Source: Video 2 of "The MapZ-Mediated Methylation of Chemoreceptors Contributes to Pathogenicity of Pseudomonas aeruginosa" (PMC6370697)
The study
The authors examine MapZ, a c-di-GMP-binding adaptor protein that interacts with the chemotaxis methyltransferase CheR1, and test its role in chemoreceptor methylation, chemotaxis and infection by the bacterium Pseudomonas aeruginosa PAO1.

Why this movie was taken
It is part of a scratch-wound assay comparing strains; this one should be PAO1/pMapZ, which overexpresses MapZ. A confluent layer of human lung-derived A549 cells was scratched with a fine tip in medium containing bacteria. Single panel, phase contrast (grey) merged with fluorescence. Bacteria were stained with Vybrant DyeCycle Green (green); propidium iodide marks damaged A549 cells (its display colour is not stated; yellow in the frames may be this signal or overlap with green). The printed clock runs from 00:00 to 30:03, probably min:s, about 20 s per frame; the methods instead state every 30 s for 15 min. Scale bar 10 µm, according to the related figure.

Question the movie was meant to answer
How are the bacteria of this strain distributed around wounded A549 cells, and does this change over time?

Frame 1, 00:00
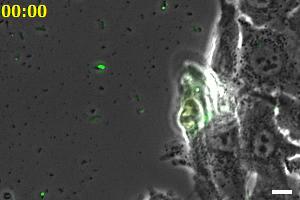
This system pairs a wounded epithelium with a bacterium that can swim toward injury. In other work, *P. aeruginosa* uses membrane chemoreceptors to sense chemical gradients such as those around damaged cells. The receptors control the kinase CheA, which sets how often the flagellar motor switches direction. CheR1 methylates the receptors and CheB removes the methyl groups, so sensitivity resets and a cell can compare present with past concentrations. MapZ bound to c-di-GMP inhibits CheR1, so excess MapZ, expected in this strain, should impair adaptation and probably weaken accumulation at the wound.

At the start, the scratch has left a bare zone beside surviving A549 cells, which stay flat and joined, with distinct nucleoli and unlabelled nuclei. One cell at the margin is injured: its body is retracted and phase-bright, and its nucleus carries signal that probably includes propidium iodide, which enters only when the plasma membrane is breached. Such a cell probably leaks its contents, making it a likely attractant source. The diffuse signal in its cytoplasm may be DyeCycle bound to host nucleic acid, so it cannot be counted as bacteria. Labelled rods are sparse and scattered across the gap. A few bright spots on the injured cell could be attached bacteria, but no dense cluster surrounds it yet. One frame cannot show swimming.

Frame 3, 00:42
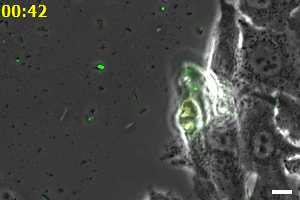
The bacterial population now shows two behaviours, swimming and surface attachment, but no build-up at the injured cell. At 00:23 one labelled bacterium leaves a nearly straight trail about 15 µm long ending at the injured cell's tip, and a broad labelled blur lies over an intact neighbour, probably another moving or out-of-focus bacterium. The first most likely swam during the exposure, so at least some cells still have working flagellar motors. That fits other work, where *cheR1* mutants swim but reverse less often (PMC3062574). One track cannot show direction or gradient sensing, and both marks are gone by 00:42. Two pale, unlabelled streaks in the gap then are probably other swimmers, so the dye misses some bacteria.

Most labelled rods keep their places, and some change apparent length or orientation, consistent with pivoting while attached by one pole. A bright spot persists on the injured cell, probably an attached bacterium. The nucleus beside it gains about half as much signal again within these 42 s, so propidium iodide is probably still entering through a breached membrane; the neighbouring flat cells stay unlabelled.

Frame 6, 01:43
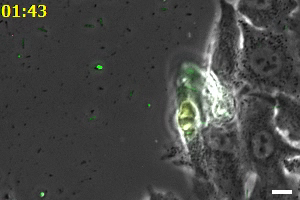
The bacteria are exploring and repositioning on surfaces, still without gathering at the wound. On the injured cell, the bright spot persists to 01:03, then a thin line lies at nearly the same place at 01:23 and 01:43. A rod held upright by one pole has probably tipped flat, as in the shift to firmer attachment described for *P. aeruginosa*; departure of one bacterium and arrival of another cannot be excluded.

Near the injured cell, a rod shifts about 4 µm toward it over the minute and becomes a compact spot, suggesting that it now stands on end. Such slow travel is far below swimming speed, so type IV pili could be pulling it, though drift remains possible. One labelled rod leaves the margin, another settles in the gap, and transient unlabelled streaks still indicate swimmers. This exchange fits motile cells failing to accumulate, but two minutes is too short to attribute that to MapZ. Meanwhile the injured nucleus gains about 40% more signal, as expected if its membrane stays open to propidium iodide.

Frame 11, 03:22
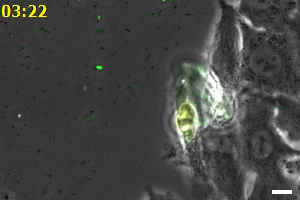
The bacteria are holding to surfaces loosely and then letting go, so contact with the injured cell still does not become a growing cluster. The rod that had lain across the injured cell swings round from 02:23. Two lines are visible at 02:42, and by 03:22 a brighter spot sits at the cell's rim with fainter ones below it. A second bacterium has therefore probably joined, with one or both pivoting or being pulled by type IV pili. This weakens my earlier suggestion of firmer attachment.

The rod that had crept toward the wound tips flat at 02:02, shifts slightly, and cannot be found by 03:03, so it probably detached. In the gap, one bacterium goes from lying flat to standing on end, while another upright one tips over or leaves. Such reversible attachment is common early in *P. aeruginosa* colonisation. A bacterium touching an intact neighbour at 03:03 is gone 20 s later.

The injured nucleus brightens by about half again, and from about 03:00 the phase-bright body beside it begins to gain the same signal. Propidium iodide is probably now reaching a second compromised cell, while the flat neighbours stay unlabelled.

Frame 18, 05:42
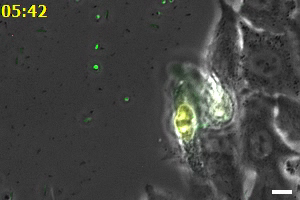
The injured A549 cell is probably still losing control of its shape: from about 04:43 a rounded, diffusely stained lobe swells from its upper end into the gap, and its granular tail looks narrower by 05:42. The lobe resembles a bleb, in which membrane lifts off a weakened actin cortex and fills with cytoplasm. Propidium signal keeps climbing in the nucleus and strengthens in the phase-bright body beside it, so two damaged cells probably adjoin here, yet bacteria do not gather.

The spot at the injured cell's rim is gone by 03:43, when brighter spots appear in the fold below. At 04:02 a compact spot appears at the edge of the stained nucleus and remains through 05:42, so one bacterium has probably attached there. A short line in the fold below also persists, but may be stained host material. Another labelled mark at the cell's gap-facing side lasts one frame at 04:23, probably a passing bacterium.

In the gap, the brightest rod stands upright by 03:43 and stays so; another arrives above it at 04:02, remains and tips over. Pale streaks still mark swimmers. Retention is therefore at least as evident away from the wound, compatible with weak chemotaxis but not proof of a MapZ effect.

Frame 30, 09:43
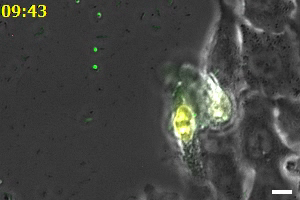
The wounded margin now holds a few bacteria for minutes, but their numbers still do not build up. A labelled rod appears at the upper end of the phase-bright body by 06:22 and stays through 09:43, changing angle as if tethered. It ends as a forked shape, probably a second bacterium beside it, though one moving rod imaged twice is possible. The bacterium at the nuclear edge keeps its place, and another labelled rod wavers beside the cell's gap-facing edge from 08:23 to 09:22. The line in the fold fades to small spots, so it was host material or a bacterium that moved.

The injured cell's lobe spreads a few micrometres further into the gap and covers about a third more area. Its total stain rises rather than falls, so it is still filling, as a bleb without a restored cortex would. Propidium signal about doubles in the second body, marking progressive membrane failure there; flat neighbours stay unlabelled.

In the gap, two bacteria stay upright. The one nearest the wound tips over at 07:43, shifts about 7 µm by 08:23 and is gone 20 s later. Capture and release thus roughly balance, as expected if wound-directed bias is weak; without the comparison strains, MapZ cannot be credited.

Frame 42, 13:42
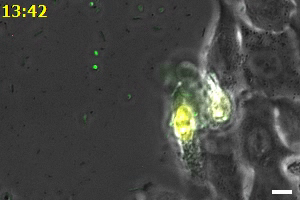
The injured A549 cell still exchanges bacteria with its surroundings rather than accumulating them, while the clearest new attachment forms elsewhere. A bent, weakly labelled filament about 8 µm long, probably two or more bacteria end to end, appears by 10:02 beside the thin margin of another A549 cell below the gap. It swings round by 11:03 and then stays at that margin. This cell edge shows no damage signal, so the site argues against simple guidance to the leakiest cell.

On the injured pair, the rod or pair tethered to the phase-bright body no longer projects by 11:03, so it detached or folded flat. The spot at the nuclear edge persists, like a firmly attached bacterium. Another appears at the cell's gap-facing edge at 13:22, and a faint line crosses the cytoplasm above the nucleus, perhaps a stained host fold.

The lobe grows further, to about 200 µm². In other cells blebs usually retract within minutes as cortex reforms (PMC5709380), so the cortex here has probably failed to rebuild. Propidium signal rises in both damaged cells, but not in flat neighbours, whose granules keep rearranging.

In the gap, one upright bacterium holds its place, another shifts about 2 µm, a third swings round, and a fourth settles nearest the wound at 11:23. Several phase-dark rods carry little dye, so bright spots undercount the bacteria.

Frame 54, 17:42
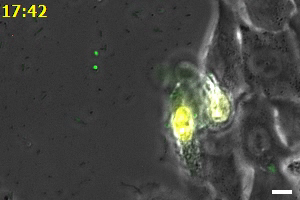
A labelled bacterium is now travelling slowly over the intact epithelium rather than toward the injured cell. It appears at a neighbour's border at 15:23 and ends nearly 19 µm away by 17:42, crossing that flat cell toward a rounded, phase-bright one. If it is a single bacterium, its net speed is near 0.13 µm/s, far below swimming, but its orientation changes from frame to frame and at 17:42 its phase and fluorescence images lie about 4 µm apart, so it can also move faster between exposures. Type IV pilus twitching is possible, though medians reported inside epithelial cells are nearer 0.05–0.07 µm/s (PMC6703432); a loosely held cell rolling or jiggling along the surface fits too. The cell it crosses keeps an unlabelled nucleus, so contact brings no visible membrane damage.

Swimming persists: at 15:02 one bacterium leaves a trail about 20 µm long in the gap. The bacterium nearest the injured cell brightens and dims as if nodding on a tether, but remains, and two upright ones stay put.

On the injured cell, a bacterium at the gap-facing edge wavers by about 3 µm through most of the interval, and the spot at the nuclear edge persists. The lobe keeps enlarging and propidium signal keeps rising. Two held bacteria are still not a cluster.

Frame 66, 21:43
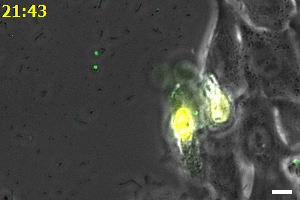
The slow-moving bacterium reaches the rounded, phase-bright A549 cell and pauses there, so it is still away from the wound. It first backs off, moving about 5 µm away from that cell by 18:22, then changes heading and orientation repeatedly before travelling about 12 µm onto the rounded cell between 19:42 and 21:03, where it stays within about 1 µm to 21:43. This back-and-forth argues against steady drift, but the steps have little persistent direction. Type IV pilus twitching, a loosely tethered cell jiggled by diffusion, or weakly propelled surface travel could each produce it. The target carries no visible damage signal, so there is no sign that contact harms it.

At the wound, the spot on the nuclear edge persists, the lobe stays swollen and no cluster forms. The phase-bright oval now shines strongly with propidium signal, supporting a second damaged cell and making the lack of attraction more notable.

Both upright bacteria in the gap remain anchored. The bacterium nearest the wound now lies flat as a phase-dark rod with almost no dye signal, and a neighbouring labelled rod shows a dark second arm. Attached bacteria can therefore persist after their dye signal fades. The filament at the other cell's margin also stays attached and phase-dark.

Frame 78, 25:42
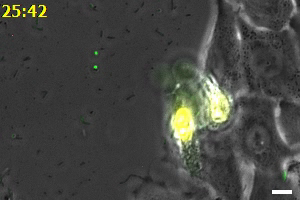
The slow-moving bacterium resumes travelling after its pause on the rounded A549 cell. It shifts about 5 µm across the cell by 23:02, appears outside the rim by 23:42, slows around 24:23–25:02, then moves another 6 µm in 20 s and aligns along the edge. Steps reach about 0.3 µm/s and have little lasting direction, so they resemble a random walk close to the surface. Type IV pilus twitching can look like this, but a loosely held bacterium moved by diffusion is equally plausible, and replacement by another bacterium is possible.

The injured cell still releases most of what it catches. Two brief visitors at 23:02, a line across its upper end and a spot beside the nucleus, are gone by 23:42. The long-lived spot beside the nucleus dims from 24:43 and becomes a faint line by 25:42, so that bacterium probably tipped flat or detached. Labelled bacteria pass through the gap, one offset from its phase image as expected for a swimmer moving between exposures.

Two upright bacteria stay anchored in the gap, and the filament at the margin of the unstained cell persists, about 14 µm long by 25:42. Motility and adhesion therefore continue without accumulation at the wound.

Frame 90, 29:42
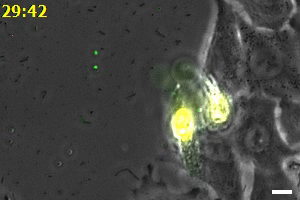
The slow-moving bacterium keeps wandering over intact epithelium and then leaves, never turning toward the wound. It travels about 8 µm up the rounded cell's edge by 26:22, falls back almost the same distance by 27:02, then follows the lower rim, is last seen at 28:23 and is out of view by 28:43. Steps up to about 0.34 µm/s with reversals mean active twitching is possible but not established; loose attachment with diffusion along the cell edge could look the same. The rounded cell stays unstained.

Between the two damaged cells, a faint line at 25:42 becomes a compact spot by 26:22 and persists to 29:42. If this is the long-lived bacterium from before, it had tipped flat rather than detached, and has stood up again; a new arrival remains possible. A bright labelled spot touches the injured cell's upper end at 26:43 and is gone 20 s later, so contact still does not ensure capture.

The two upright bacteria in the gap and the filament at the unstained cell's margin stay anchored, and small phase-bright bodies in the gap by 29:42 are probably weakly stained bacteria, upright or out of focus. Over nearly 30 minutes, attachment and motility have persisted without a cluster at the wound. That fits weakened chemotaxis under excess MapZ, but the comparison strains must establish the cause.

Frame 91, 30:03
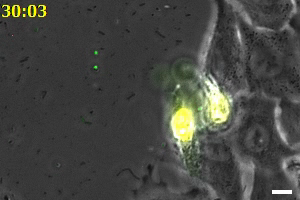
The bacteria keep exchanging between fluid and surface in the last 20 s, and the recording ends without a cluster at the wound. Of the small phase-bright bodies in the gap, one disappears, so it was probably suspended. Another fades at almost the same place, where a mark has flickered between dark rod and bright spot for over a minute, so it is more likely a bacterium tilting on a tether. New pale marks appear near the margin. The spot between the two damaged A549 cells broadens slightly but stays put, also consistent with a tethered bacterium, and a faint labelled spot beside the injured cell's tail may be another.

The two upright bacteria in the gap and the filament at an unstained cell's margin remain anchored, the damaged cells keep their nuclear signal and swollen lobe, and neighbouring nuclei stay unlabelled. Damaged cells have thus persisted beside a population with motile members, without drawing them together. Impaired receptor adaptation under excess MapZ could explain this, but weak attractant release or dim staining could contribute. Timing matters too: in scratched airway cells, wild-type swarming peaked within 5 minutes and ended by 15 (PMC4816407), so an early transient could precede this recording. The comparison strains must decide.

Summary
*P. aeruginosa* steers by comparing chemical concentrations over time, which requires CheR1 to methylate its chemoreceptors. In other work, c-di-GMP-bound MapZ inhibits CheR1 and slows motor switching (PMC13584743), and *cheR1* mutants still swim but reverse less often (PMC3062574), so overexpression should weaken steering without abolishing swimming. At 00:00 one wound-edge A549 cell already carried nuclear propidium signal, with few labelled bacteria around it. That signal rose about fivefold in the first six minutes and kept climbing until the display saturated; a second body beside it gained the same signal from about 03:00. The first cell swelled a lobe from about 04:43, which more than doubled in area by the end. Straight trails at 00:23 and 15:02 showed that some bacteria swam. Others attached, pivoted and left; one held near the injured nucleus from 04:02 to at least 24:23, and two stood anchored in the gap to 30:03. From 15:23 to 28:23 one bacterium, if the same throughout, wandered over intact cells. A bent filament, probably a bacterial chain, docked at the margin of an undamaged cell from about 10:02. No cluster formed at the damaged pair.

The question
Bacteria stayed sparse and scattered around the wounded cells, with no lasting accumulation. Individuals exchanged throughout, but the damaged pair held only a few labelled spots at any time, and labelled area within about 10 µm of it tended to fall. Part of that fall is dye loss: one upright bacterium that never moved lost more than half its signal between 06:03 and 30:03, and some attached bacteria remained as phase-dark rods. The movie answers the distribution question fairly clearly for this field, but only partly overall, because weak staining and host signal can hide bacteria.

In the companion PAO1 movie, several bright rods occupy the clefts of damaged cells throughout, with more labelled area near damage even allowing for its larger wounded region. That supports weaker accumulation here, but each strain is one field with different damage and staining. In the *ΔcheR1* movie, host staining prevents a reliable count. Wild-type swarming to scratched airway cells can peak within 5 minutes and end by 15 (PMC4816407), so timing also matters. MapZ remains a probable, not demonstrated, cause.

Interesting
1. Damage signal rises in two neighbouring cells while bacteria near them stay few. Scratch injury, rather than bacterial attack, may drive slow membrane failure. I am confident of the rise, unsure of the cause. A bacteria-free scratch, imaged with unsaturated propidium iodide and DyeCycle channels kept separate, would test this.

2. A bacterium wanders over intact epithelium for 13 minutes with steps up to about 0.34 µm/s. Its mean squared displacement grows in proportion to time, as in a random walk, so loose tethering with diffusion explains it as well as twitching does; reported twitching medians in epithelial cells are slower (PMC6703432). Faster imaging of PAO1/pMapZ with and without *pilA* would separate these. I am confident it lacked lasting direction, not of its motor or single identity.

3. The most obvious retained bacteria were not at the leaking cells: a probable chain about 14 µm long by 25:42 at an unstained cell's margin, and rods in the gap that lost their dye signal. Growth after attachment could explain the long shapes, though tilt and focus could change apparent length, so confidence is low. Constitutive fluorescent protein labelling and focus-stabilised z-stacks would test it.

